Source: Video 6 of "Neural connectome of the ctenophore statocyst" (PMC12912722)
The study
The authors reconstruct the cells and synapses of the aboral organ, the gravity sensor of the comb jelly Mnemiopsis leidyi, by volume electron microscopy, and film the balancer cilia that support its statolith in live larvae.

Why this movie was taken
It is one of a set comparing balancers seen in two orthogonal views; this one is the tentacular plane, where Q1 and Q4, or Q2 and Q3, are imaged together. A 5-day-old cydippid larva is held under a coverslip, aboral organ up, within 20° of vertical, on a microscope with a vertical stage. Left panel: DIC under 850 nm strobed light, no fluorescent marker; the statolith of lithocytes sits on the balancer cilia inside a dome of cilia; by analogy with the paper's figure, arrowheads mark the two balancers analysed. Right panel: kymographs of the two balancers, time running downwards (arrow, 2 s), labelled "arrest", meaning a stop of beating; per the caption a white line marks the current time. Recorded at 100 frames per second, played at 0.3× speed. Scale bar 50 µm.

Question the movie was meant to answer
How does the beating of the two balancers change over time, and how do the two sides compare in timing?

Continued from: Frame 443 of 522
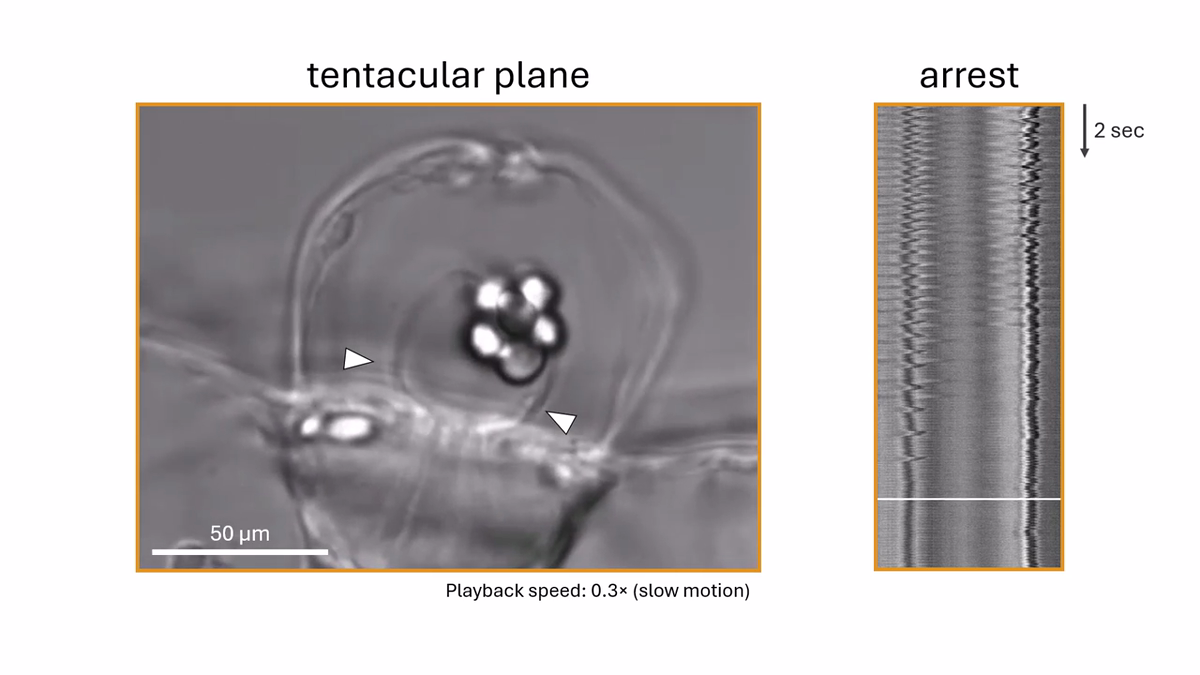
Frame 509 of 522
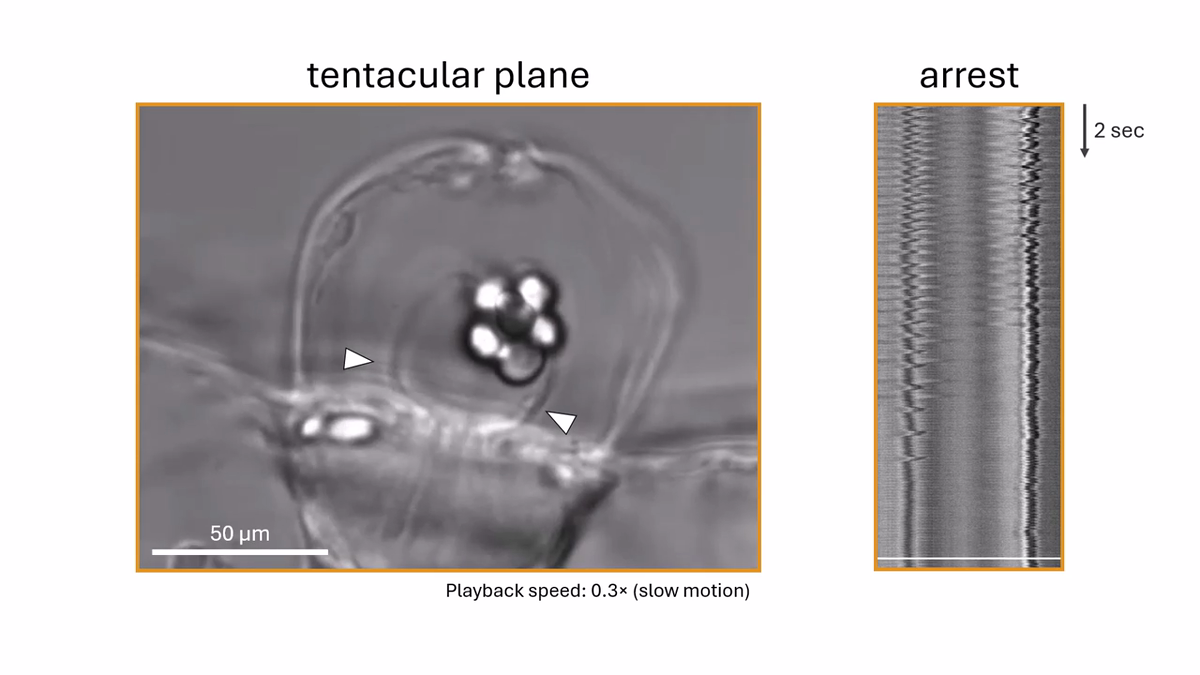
The freer balancer is in sustained arrest. For a further 2.2 s it rests in its outer arc with no inward bend, and it has now gone about 3.7 s without a stroke, some four times its last intervals and twelve times its early ones. Its base, which had crept inward, slides back outward by a micron or so, so the bend that preceded earlier strokes relaxes without a snap. That looks like a pacemaker that stays below threshold rather than a motor stalled halfway.

The loaded balancer keeps a steep pose. Its residual movements are about 0.3 µm, no larger than those of the still freer balancer, so they are probably small vibration of the preparation and not residual beating. One slow lean inward of less than a micron, lasting about 0.4 s, is the only distinct movement. Both sides are therefore quiet by the same measure.

The lithocytes shift by about a micron or less, so the statolith's support does not depend on large strokes. Neural inhibition fits a pause this long, but this movie cannot show it.

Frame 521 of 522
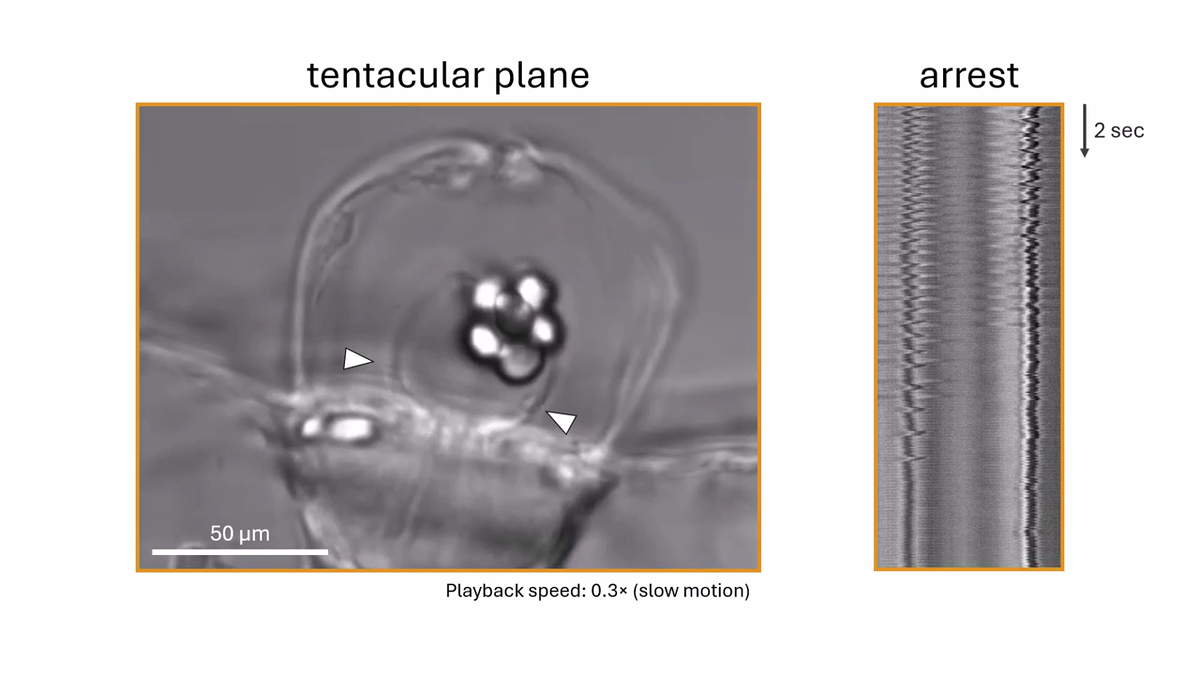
Both balancers stay arrested to the end of the record. Over a final 0.4 s or so, longer than one early beat, the freer balancer holds its smooth outer arc with no inward bend, so its stroke-free period reaches about 4 s by the kymograph's scale. The loaded balancer remains steep and still. The statolith stays in place, as elastic support without large strokes would allow.

Overall, the two sides began with different rhythms, near 3 Hz on the freer side and about half that for the loaded side's large strokes. They quieted separately: the loaded side lost its large strokes first, while the freer side slowed step by step at full stroke size and then stopped. Work on the same animal describes one nerve-net neuron spanning all four quadrants and two smaller ones shared by Q1–Q2 and by Q3–Q4 (PMC13482580), so the pair seen here would share only the large one. Partly separate neural control could explain this, as could unequal loading, and no neural activity was recorded. Because neither side resumes before the movie ends, it cannot show whether the arrest is reversible.

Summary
The larva's statolith rests on balancers, bundles of cilia that serve as both springs and pacemakers. Times follow the kymograph's 2 s mark, which equals 60 movie frames; if these frames are the stated 100 per second, true times are 0.3 times as long and rates 3.3 times higher. At first the freer balancer beats near 3 Hz: it snaps inward with a bulge over the floor, holds, springs back as quickly and waits in its outer arc. The loaded balancer makes one large stroke for about every two of these, sweeping its lower shaft about 3 µm over the floor. The statolith rocks by a micron or two, so the bundles bend without throwing their load.

The loaded balancer makes its last large stroke near 5 s. From then on the freer one slows without losing stroke size, from about 0.3 s between strokes to 0.5 and finally 0.8–1 s. Its last stroke comes near 13 s, and both sides then stay still for about 4 s, to the end. The statolith stays supported, probably by the bundles' elasticity. Inhibition through the nerve net could explain the quieting, but no neural activity was recorded.

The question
The movie answers this for one pair. The two sides beat at different rates (frames 13–149), and the loaded side's large strokes slide from just after to 4 frames before its partner's. They stop separately: the loaded side after frame 149, with small undulations that follow the statolith's rocking until about frame 205, and the freer side after frame 399. So these two balancers are neither synchronised beat by beat nor arrested together. In the paper's sagittal arrest movie both sides stop within about a beat of each other, and in its tentacular re-beat movie one side restarts several beats before the other. The aboral nerve net has one neuron spanning all quadrants and two smaller ones serving Q1–Q2 and Q3–Q4 (PMC13482580), so this plane would pair balancers that share only the large neuron. That fits looser coupling here, but one larva cannot establish a rule.

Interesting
1. The freer balancer slows while its strokes stay large, and its base creeps inward before each snap. After the last stroke the creep recurs and relaxes without a snap (frames 400–470). Stroke initiation may be gated separately from bending. I am fairly sure of the pattern, less of the mechanism. Calcium imaging of balancer cells would test it.

2. The two-to-one ratio could reflect slower pacemaking on the loaded side, the statolith's load, or a shared signal that side answers only on alternate beats. I am fairly sure of the ratio, unsure of the cause. Tilting the larva to swap the loads, or removing the statolith, would separate these.

3. The dome's flank on the loaded side becomes more angular between about frames 120 and 255 and stays so, while the floor shifts by about 1 µm and the upper lithocytes lean toward the freer side. The loaded balancer stops in this period. Altered load, muscle contraction or slow drift may be involved. I am fairly sure of the shape change, not of any link to arrest. Measuring dome shape across repeated arrests and undisturbed recordings would test it.

